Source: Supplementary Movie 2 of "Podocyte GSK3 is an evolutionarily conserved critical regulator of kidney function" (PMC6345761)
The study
The authors ask what the kinase GSK3 (two forms in mammals, alpha and beta) does in podocytes, the cells on the urinary side of the kidney's glomerular filter, and in the equivalent Drosophila nephrocytes, using gene deletion and inhibitors.

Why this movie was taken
To follow living cultured podocytes over time. The line comes from mice with floxed GSK3 alpha and beta and carries a temperature-sensitive SV40 antigen: cells proliferate at 33 °C and are switched to 37 °C to differentiate. A lentivirus carrying Cre recombinase deletes both genes. The text cites Movies 1 and 2 together for the deleted cells; the caption does not say how they differ, so it is unsure whether this one shows deleted cells or a control. Single panel, phase contrast, no fluorescent marker, IncuCyte ZOOM system. The methods give live imaging at 5–7 days after transduction. The printed clock runs from day 0, 0:00 to day 2, 16:00 (64 h), about 1 h per frame. Scale bar 100 µm; field 0.48 x 0.31 mm.

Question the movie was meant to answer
How do individual podocytes behave over these days, and do their shape, nuclei or number change?

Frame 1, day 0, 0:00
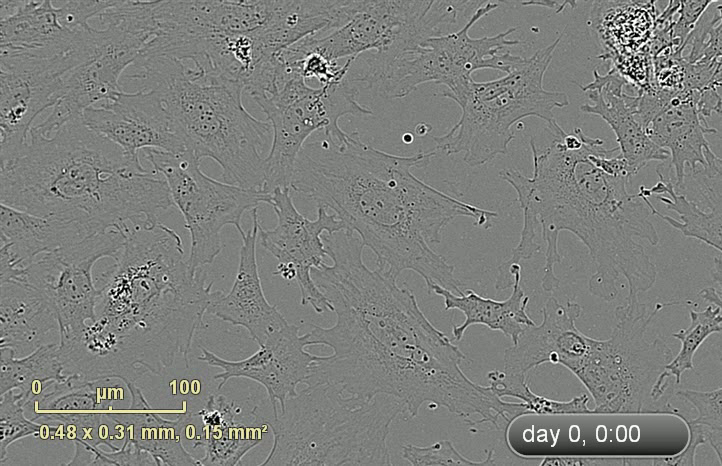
These are conditionally immortalised mouse podocytes, the cells that in the kidney wrap glomerular capillaries with interlocking foot processes and help keep protein out of the urine. Mature podocytes are normally post-mitotic and poorly replaced, so a failed attempt to divide can cost the filter a cell. In this line, SV40 antigen drives proliferation at 33 °C, and its loss at 37 °C lets the cells leave the cycle and spread. GSK3 alpha and beta are known from other cells to restrain beta-catenin and to influence microtubules and cell-cycle regulators, so losing both could alter shape, adhesion or division. Whether these cells have lost them is uncertain.

At the start the podocytes are mostly well attached and spread, with thin lamellae, branched processes and gaps between neighbours, as expected of a differentiated culture. The population is uneven: small, spindly or stellate cells lie among very broad ones. The enlarged cell has one large oval nucleus, roughly 30 µm long, with several dense nucleoli, which may reflect flattening or extra DNA; phase contrast cannot measure ploidy. Some cells carry dense granules or vacuoles, and refractile clumps are probably dying cells or their remains, suggesting stress. I see no clear rounded mitotic cell, but one frame cannot establish cell-cycle arrest.

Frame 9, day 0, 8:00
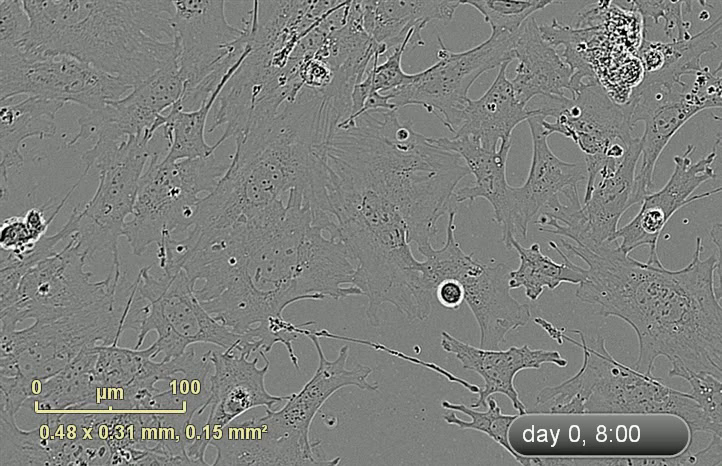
These podocytes are migrating strongly, so the spread shapes at the start were passing states of crawling cells rather than a settled layer. The broad cell with the large nucleus travels roughly 90 µm in 8 h, while the refractile clump near it hardly moves. It keeps one visible nucleus and does not divide. Smaller cells rebuild their processes hourly, probably by actin-driven protrusion and adhesion turnover. By 7:00 a beaded strand over 100 µm long links to one of them, probably a tail whose rear adhesions released slowly.

Some cells also lose their spread form. A haloed round cell appears at 3:00, with an elongated granular body nearby at 4:00 and a small spread cell at 5:00. This fits rounding and respreading, possibly a failed division, but hourly sampling cannot confirm identity or exclude two daughters. A new smooth sphere, about 20 µm wide, at 8:00 could be mitotic or detaching; its fate will tell.

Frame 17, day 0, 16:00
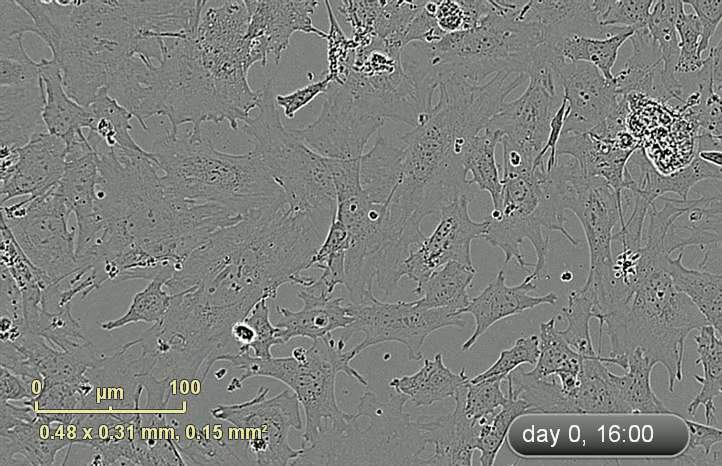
Podocytes repeatedly round up and then disappear as spheres, so at least some of them are probably still attempting mitosis. The sphere left open at 8:00 is gone an hour later, replaced by a compact haloed body beside a spread granular cell. Two more spheres at 11:00 are gone by 12:00, with small spread cells near their places.

A burst of rounding follows. At 12:00 several haloed bodies stand in the upper half, among them a sphere about 24 µm wide, a two-lobed body and a cluster of small round ones, and by 13:00 small or flat cells lie near most of these places. In the same hour a broad cell in the centre contracts into a ragged sphere about 25 µm wide, leaving radial retraction fibres on the surface it had covered; by 14:00 it is gone and small granular cells lie around its place. A much larger haloed cell at the top edge at 15:00 also gives way to broad lamellae by 16:00. Broad cells therefore round up too, either to divide or in a contraction or failed division that ends in respreading; no nuclei are clear enough to decide.

At 15:00 two haloed bodies lie side by side, and by 16:00 one refractile body sits against a small spreading cell, as readhering daughters might, though migration and hourly sampling leave detachment possible. A radial cluster of bleb-like particles, new at 16:00, looks like a fragmenting cell. The long beaded strand is gone by 11:00, as expected of a retracting tail.

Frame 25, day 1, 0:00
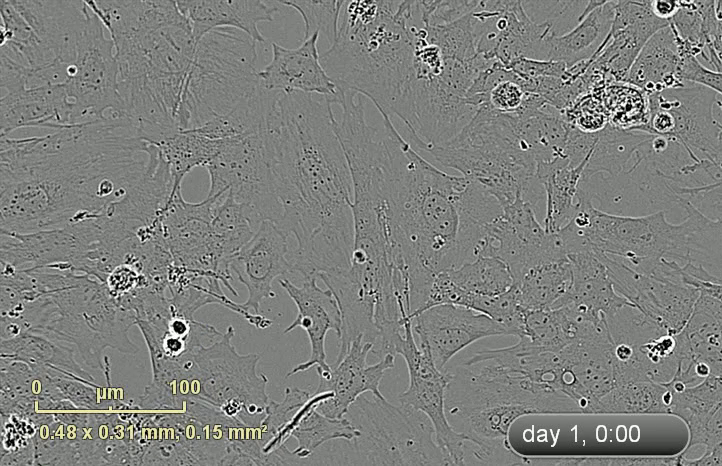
Rounding in these podocytes now seems to have at least two outcomes, which fits continued division attempts alongside cell death. A smooth sphere at 20:00 is followed an hour later by an elongated, two-lobed body close by, as in a cell splitting. A teardrop and a round body lie together at 23:00; by 0:00 spread cells occupy their place. Both fit cytokinesis and readhesion, but no chromosomes or midbody are resolved.

A third cell fares worse. A sphere about 20 µm wide stands on cleared substrate at lower left at 22:00, becomes a ragged haloed body by 23:00, and two round haloed bodies remain near its place at 0:00, with no spread daughters. This could be a division whose products fail to readhere, or a cell breaking up. Granular round bodies near the large clump also recur for hours without obviously spreading, so they are more likely dying or loosely attached than mitotic. The bleb cluster is smaller at 17:00 and gone by 19:00, so its fragments detached or were engulfed.

Migration continues: at 21:00 two contracted cells trail long, thin processes, gone by 23:00, probably retracting tails. One broad cell keeps a single large oval nucleus from 21:00 to 0:00, showing no division.

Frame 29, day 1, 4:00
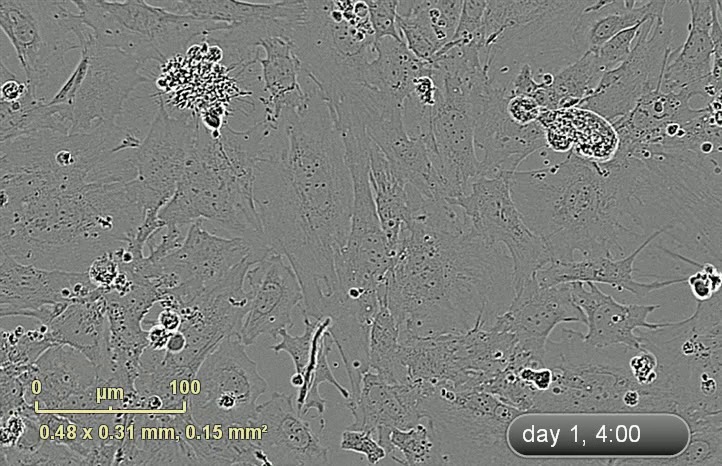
At least one podocyte now appears to complete division, the clearest case so far. Low in the field, a smooth sphere about 18 µm wide stands out at 3:00; by 4:00 two small, similar-sized cells with ruffled edges lie side by side in its place. Rounding, splitting and readhering within about two hours fits mitosis with successful cytokinesis, so these cells have not all left the cycle, though chromosomes remain unresolved. A dumbbell-shaped haloed cell, new at 3:00 and shorter but still two-lobed at 4:00, could be dividing or contracting.

Another site looks like damage. A knot of round bodies comes in over the top edge at 2:00, lies further into the field at 3:00, and by 4:00 round bodies sit on the edge of a spiky, radial mass about 50 µm across, where flat cells had been. A spread cell beneath the knot may have retracted abruptly, or the knot may itself be a dying cell coming apart; whether a failed mitosis came first is unknown.

The haloed pair near the lower left, which followed the sphere of 22:00, stays round throughout and gains a third body, so these are more likely dying cells than healthy daughters. The large clump becomes compact and a granular sphere joins it, as in an aggregate of loosely attached cells.

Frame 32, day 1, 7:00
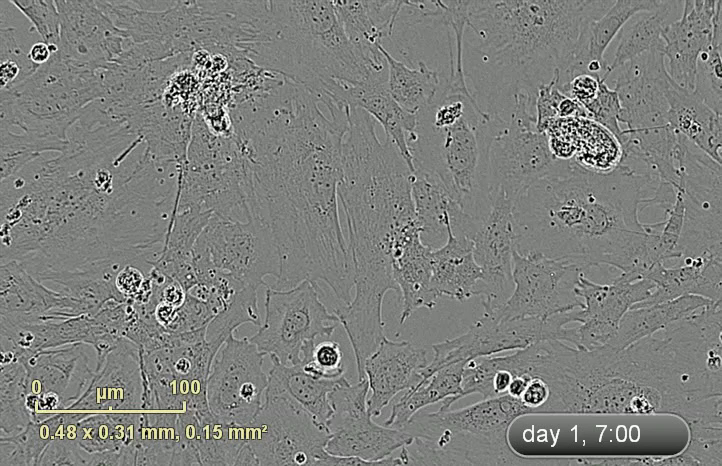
A second podocyte now appears to divide successfully, and its stages are easier to follow than in the first case. A smooth sphere rounds up beside the large clump at 5:00, two smaller haloed bodies lie there at 6:00, and by 7:00 two small, ruffled cells are spreading beside the clump. This fits mitotic rounding, cytokinesis and integrin-based readhesion within about two hours, so some cells are still cycling.

Another smooth, haloed sphere at 7:00 stands low in the field, where a spread, stellate cell had been carrying a straight, refractile rod. The rod has turned for many hours while keeping the same length, about 60 µm, so it is probably a foreign fibre moved by the cells beneath, not a contracted cell. The stellate cell has probably rounded up, to enter mitosis or to detach.

The dumbbell-shaped body from 3:00 never clearly spreads; three round bodies lie near its place at 7:00, making simple division less likely. The spiky mass is loosening and partly flattening at its edge, so some of it may be a shrunken cell respreading, while its round bodies stay unspread.

The broad cell below the clump shows two adjacent granular ovals at 7:00; an overlying cell could mimic a second nucleus.

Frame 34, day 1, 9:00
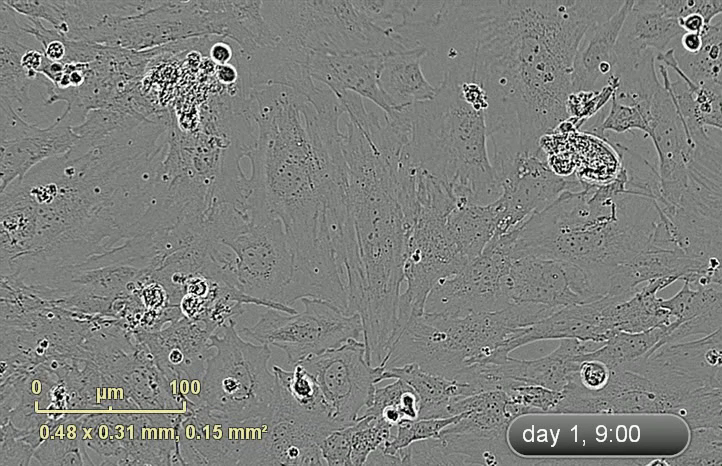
Division attempts appear to cluster here: three pairs of similar-sized, haloed round bodies are present at 9:00. Low in the field, a smooth sphere new at 8:00 is gone, and one pair lies about 30 µm away, probably its daughters. The other two pairs, beside the upper-left clump and at the upper-right edge, had no obvious sphere at 8:00, so they could be rapid divisions or neighbours rounding together. Whether they respread will tell.

The haloed sphere noted at 7:00 stays single and becomes an irregular, pointed body by 9:00. It is more likely readhering without division, or dying, than completing mitosis.

Of the three bodies in a row, the two smaller ones vanish by 8:00, with small spread cells near their place, so I dismissed division there too readily. Below the large clump, the two ovals become a scattered line of granules, so they were probably not two nuclei. The long strand at left retracts completely.

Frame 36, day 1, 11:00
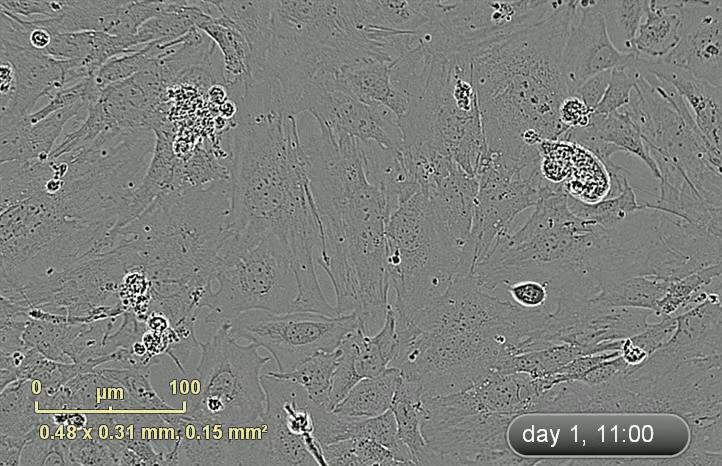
These podocytes are still dividing, and the pairs from 9:00 now mostly behave like daughters that readhere. The upper-right pair is replaced by two ruffled, spreading cells by 10:00, and small spread cells occupy the low pair's place. Beside the upper-left clump, one ruffled cell spreads by 10:00 and lengthens by 11:00, but round bodies remain there, so the second daughter's fate is unclear.

Another tight pair appears near the right edge at 10:00 with no sphere visible an hour earlier, and at 11:00 ruffled, granular cells are spreading about 30 µm away. Rounding and cytokinesis may therefore fit between hourly frames, so counting spheres would miss some divisions.

The broad, flat cell to the left of this pair has probably contracted into a smooth teardrop about 24 µm long, with short retraction fibres. Mitotic entry is likely; detachment remains possible. The upper-left clump, which is the former spiky mass, has lost its radial spikes but stays an irregular granular heap about 60 µm long with round bodies along its edge. That favours a lasting aggregate of dying or loosely attached cells over a cell respreading.

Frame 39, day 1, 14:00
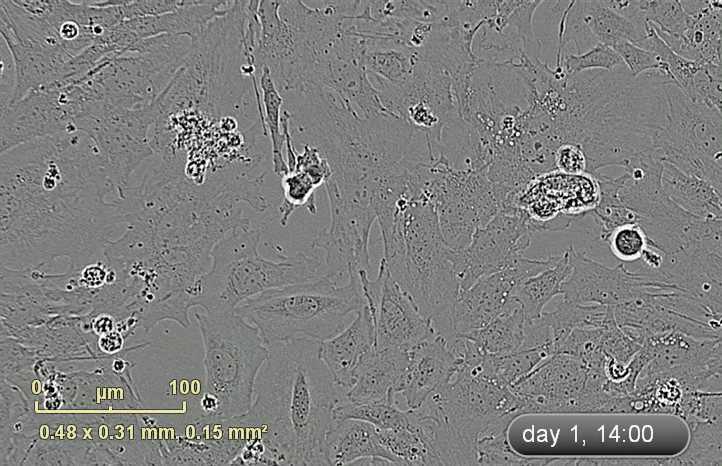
The podocyte that had contracted into a teardrop probably divided, or at least readhered alive, which argues against detachment. At 12:00 a smaller haloed body sits against a small spread cell in its place, and by 13:00 only flat, granular cells remain there. That fits two daughters readhering slightly out of step, but the same cell respreading unevenly could look similar, and no second nucleus is resolved.

Two more cells contract within the last hour. Beside the upper-right clump, a smooth sphere about 20 µm across appears where flat cells lay at 13:00, leaving cleared substrate next to it, as in mitotic rounding of a broad cell. In the centre, another becomes a haloed, irregular body with ragged processes beside a newly bare area. Its shape suggests abrupt retraction or early death more than mitosis, though rounding may be incomplete.

Phase-bright vesicles appear in or over cells at lower right by 13:00 and at upper right by 14:00, perhaps vacuoles of stressed cells or debris from dying neighbours.

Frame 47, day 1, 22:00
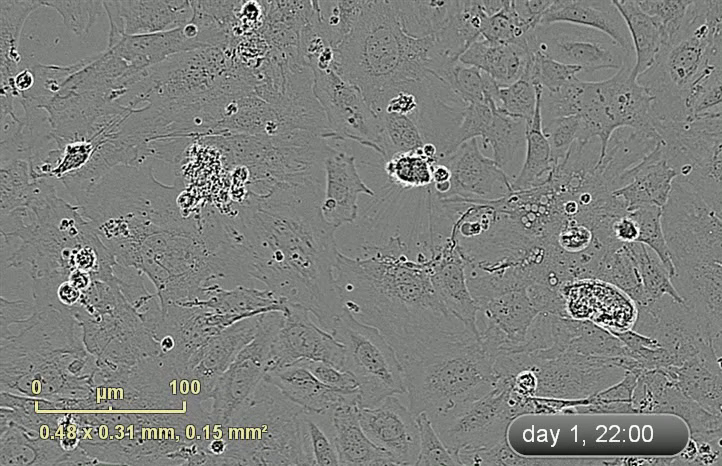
These podocytes keep cycling between contraction and readhesion, and one gives the clearest division so far because its mother cell is visible. Low in the centre, a spread cell with one oval nucleus at 15:00 is replaced at 16:00 by two equal, tightly paired round bodies, and by 17:00 small, ruffled, granular cells lie spread beside that place. Rounding, cytokinesis and the start of readhesion therefore fit within two hours.

The ragged central body of 14:00 is gone by 15:00, with two small, granular cells spread near its place, so I was probably wrong to favour early death. The sphere beside the upper-right clump also disappears by 15:00 and spread cells cover its bare substrate, fitting quick mitosis or simple respreading. A cell at lower right collapses into a granular mass at 19:00, is stellate at 20:00, and a thin cell with a long process occupies its place by 22:00, so it has probably respread.

Other cells look stressed: pale vacuoles with beaded edges mark one near the centre-right at 22:00. A broad central cell shrinks within the last hour to a dark haloed body, leaving fine radial retraction fibres; its fate is open.

The large clump keeps its lobed outline while it moves towards the lower right, away from its attached sphere, probably carried by migrating cells beneath. Broad cells whose nuclei are readable still have one oval nucleus.

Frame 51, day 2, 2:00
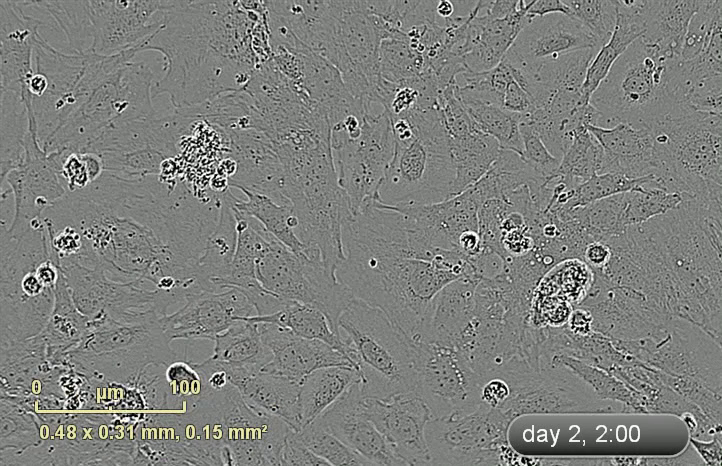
The central podocyte that contracted at 22:00 probably survived, but whether it divided cannot be told. Its dense body is gone by 23:00, granular flat cells lie in its place around a small bare gap, and lamellae cover most of the surface by 1:00. A broad cell there at 2:00 has one oval nucleus almost 30 µm long, but a similar nucleus already lay just above the contracted body at 22:00. It is therefore probably a neighbour's and says nothing about how the contracted cell ended.

A tight pair of haloed bodies appears near the top edge at 1:00 and is gone an hour later, with small granular cells near its place, as after a quick division.

The large clump bends into a lobed mass at lower right and gathers another small body. This is the aggregate present since the start, now moved down the field, so its failure to spread says nothing about a recent mitosis. At left, a contracted cell rounds, then develops a pale bleb, probably dying. The vacuole cluster has largely dispersed by 2:00.

Near the scale bar, a cell has shrunk into a spiky mass by 1:00, and a smooth sphere appears beside bare substrate at 2:00. The sphere could be entering mitosis; the spiky cell looks more like stressed retraction.

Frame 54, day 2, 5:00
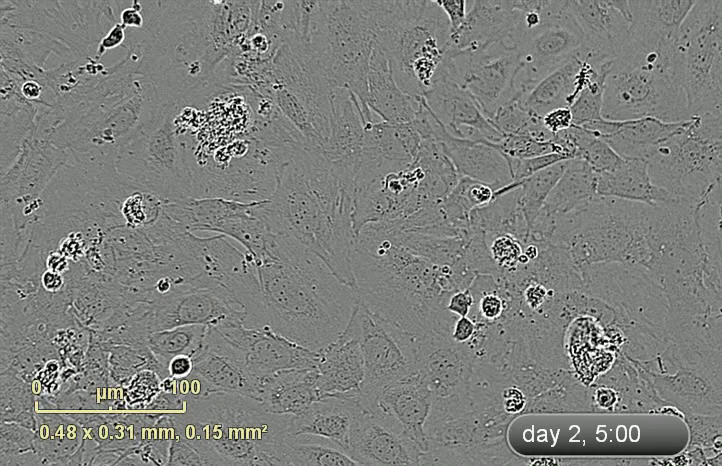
Podocytes here still divide while others degenerate beside them. The smooth sphere near the scale bar becomes two similar round bodies by 3:00, as in cytokinesis; one still stays round at 5:00, while the other begins to extend at 4:00 and is then hard to follow, so the daughters may be readhering out of step. By 5:00, two small, equal-sized, ruffled cells left of the large lobed clump meet at a narrow point, as recent daughters do.

Their parent is unclear. A broad cell had contracted close by at 3:00, with radial retraction fibres, and became spiky at 4:00. It could have divided, or it could be the granular sphere now beside the pair. The touching pair at upper left may be another rapid division.

The blebbing cell at left, now a granular sphere, favours degeneration. A spindle cell at upper right has probably collapsed into a beaded, spiky strand. The lobed clump remains the long-standing aggregate, shifting on the cells beneath it. No multinucleate cell is clear.

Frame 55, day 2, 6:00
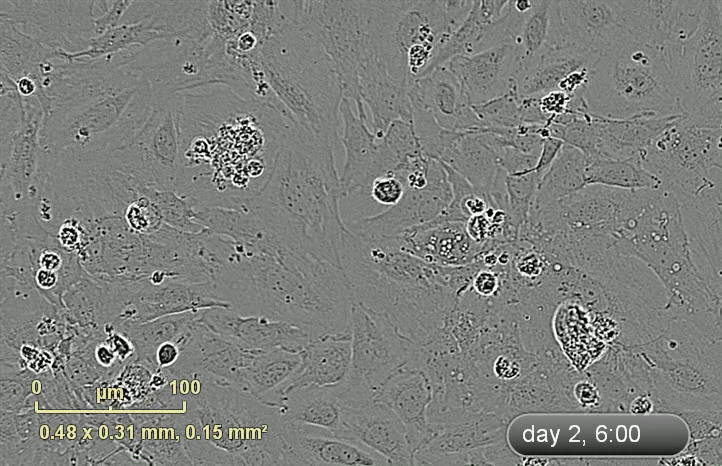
Podocytes that had rounded up are flattening again within an hour, which supports continued division. The touching pair at upper left is gone, and elongated cells are spread in its place, as expected of readhering daughters. The two ruffled cells left of the lobed clump also disappear. A faint, flat granular area and a small dark remnant lie near their site, so they probably spread or crawled away, but I cannot follow each one. The granular sphere beside them stays round, so it is more likely degenerating than a third product of that division.

New contractions follow. In the centre, a haloed sphere about 20 µm wide appears over a spread cell, and two unequal bodies round up near the scale bar. Both could be mitotic or dying.

A nearby spread cell is now full of phase-bright vesicles, suggesting vacuolation under stress or engulfed debris. The spiky strand at upper right becomes compact and granular, favouring degeneration.

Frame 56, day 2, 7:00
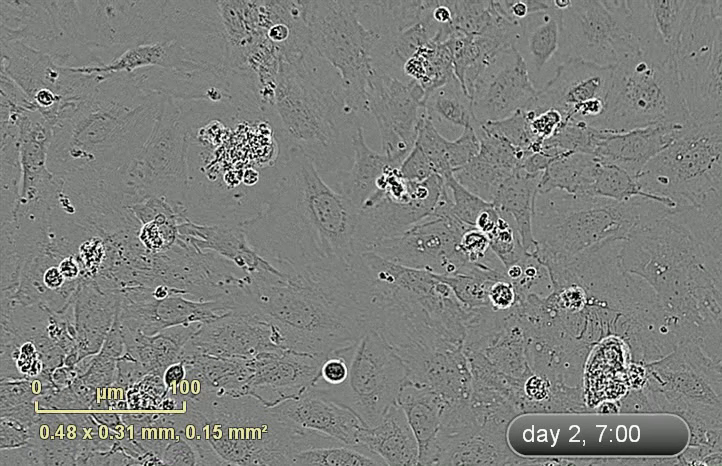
Podocytes continue to pass quickly between spread and rounded states, and a new division attempt has probably begun. Low in the centre, a smooth, strongly haloed sphere about 18 µm wide appears beside thinly spread cells, as in mitotic rounding; detachment is possible. The central sphere from 6:00 takes a ragged, lobed form without an obvious equal pair. It could be blebbing during cytokinesis, but the irregular lobes lean toward degeneration. The unequal bodies near the scale bar are gone, with thin spread cells around their place, favouring readhesion, though I cannot trace them.

The vacuolated cell remains spread and now shows only a few vesicles. The vacuoles have probably shrunk or fused, so that stress may be reversible, unless debris above it simply moved.

The lobed mass stays unspread but shifts about 30 µm along with nearby granular bodies, and fine parallel lines, perhaps retraction fibres, appear behind it. These bodies are probably carried by a moving or contracting cell beneath. No multinucleate cell is clear.

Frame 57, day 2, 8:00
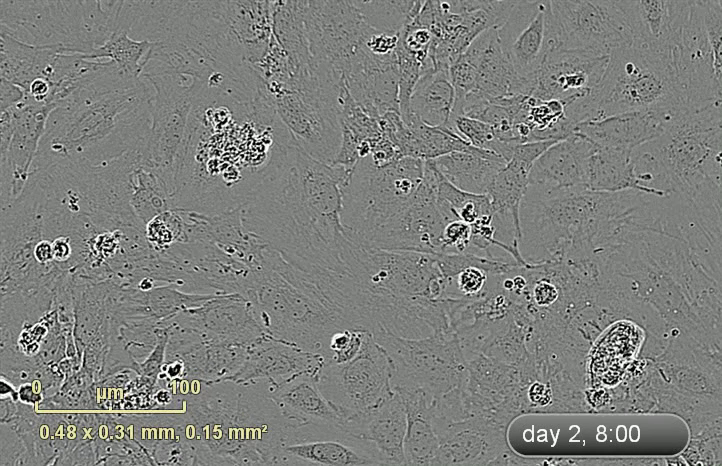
At least one podocyte that had rounded up low in the centre has left its spherical state within an hour, but whether it divided is unclear. Two small, unequal haloed bodies now sit against a broad cell about 15–20 µm from where it stood. They could be daughters emerging from cytokinesis, or a blebbing, dying cell on its neighbour. The ragged central body has mostly gone, leaving a small granular cluster over a flat cell. This fits fragmentation or partial respreading with debris left behind.

The lobed clump becomes a smoother, tilted oval, and nearby granular spheres shift up to about 20 µm, as passengers on moving cells would. Between them, a spread cell now has concave edges drawn into a thin forked process, as actomyosin tension produces between remaining adhesions.

Two dark, haloed bodies appear at the left edge by the scale bar, either contracting cells or a new division. No multinucleate cell is clear.

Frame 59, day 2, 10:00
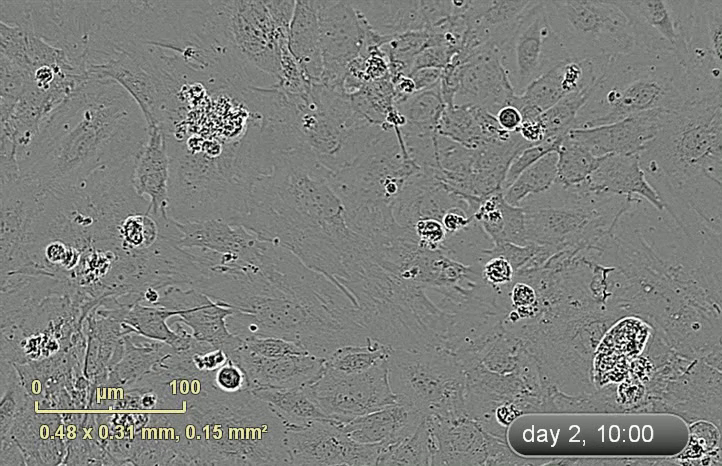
The podocyte that rounded up low in the centre at 7:00 probably completed division, settling what I left open at 8:00. By 9:00 two small, similar, granular cells lie about 30 µm apart where the unequal haloed bodies were, and by 10:00 they are more than 50 µm apart, as expected of daughters that readhere and crawl away. A neighbour could still have supplied one. The dark bodies at the left edge are also gone by 9:00, with an elongated spread cell there, favouring readhesion.

New attempts follow. In the upper-right group a cell contracts into a tight two-part body at 9:00 that is gone an hour later. At 10:00 smooth, haloed spheres stand beside the small granular clump left by the collapsed strand at upper right and near the scale bar, the latter about 18 µm wide; both look mitotic.

The lobed clump becomes more indented as other round bodies press against it. A ballooned, granular body at the lower-right edge is probably dying. The forked process has retracted. No multinucleate cell is clear.

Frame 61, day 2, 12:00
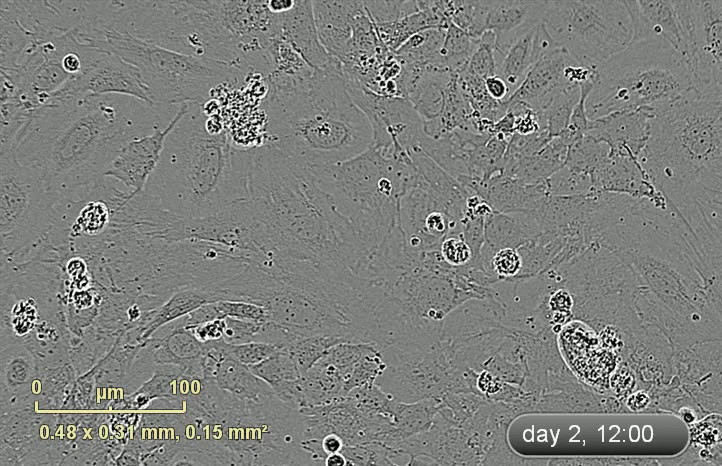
At least one more podocyte probably completes division, settling one of the spheres left open at 10:00. The sphere near the scale bar is gone by 11:00, and about 40 µm away two similar haloed bodies press together, as in late cytokinesis; by 12:00 elongated cells are spreading there. A third body beside them was probably already next to the sphere at 10:00. The displacement leaves some doubt about identity.

The sphere beside the small granular clump at upper right has a less clear fate: a smaller body remains at 11:00 and only ragged material by 12:00, fitting readhesion or fragmentation. Above it, a tight pair appears at 11:00 with no sphere the hour before; one rounded cell remains at 12:00, so daughters may be respreading out of step. Another pair is new at the bottom edge.

The large lobed clump rotates, again as passive cargo. The bleb on the degenerating cell at left disappears by 11:00, either retracted or ruptured. Broad cells with readable nuclei still show one oval nucleus each.

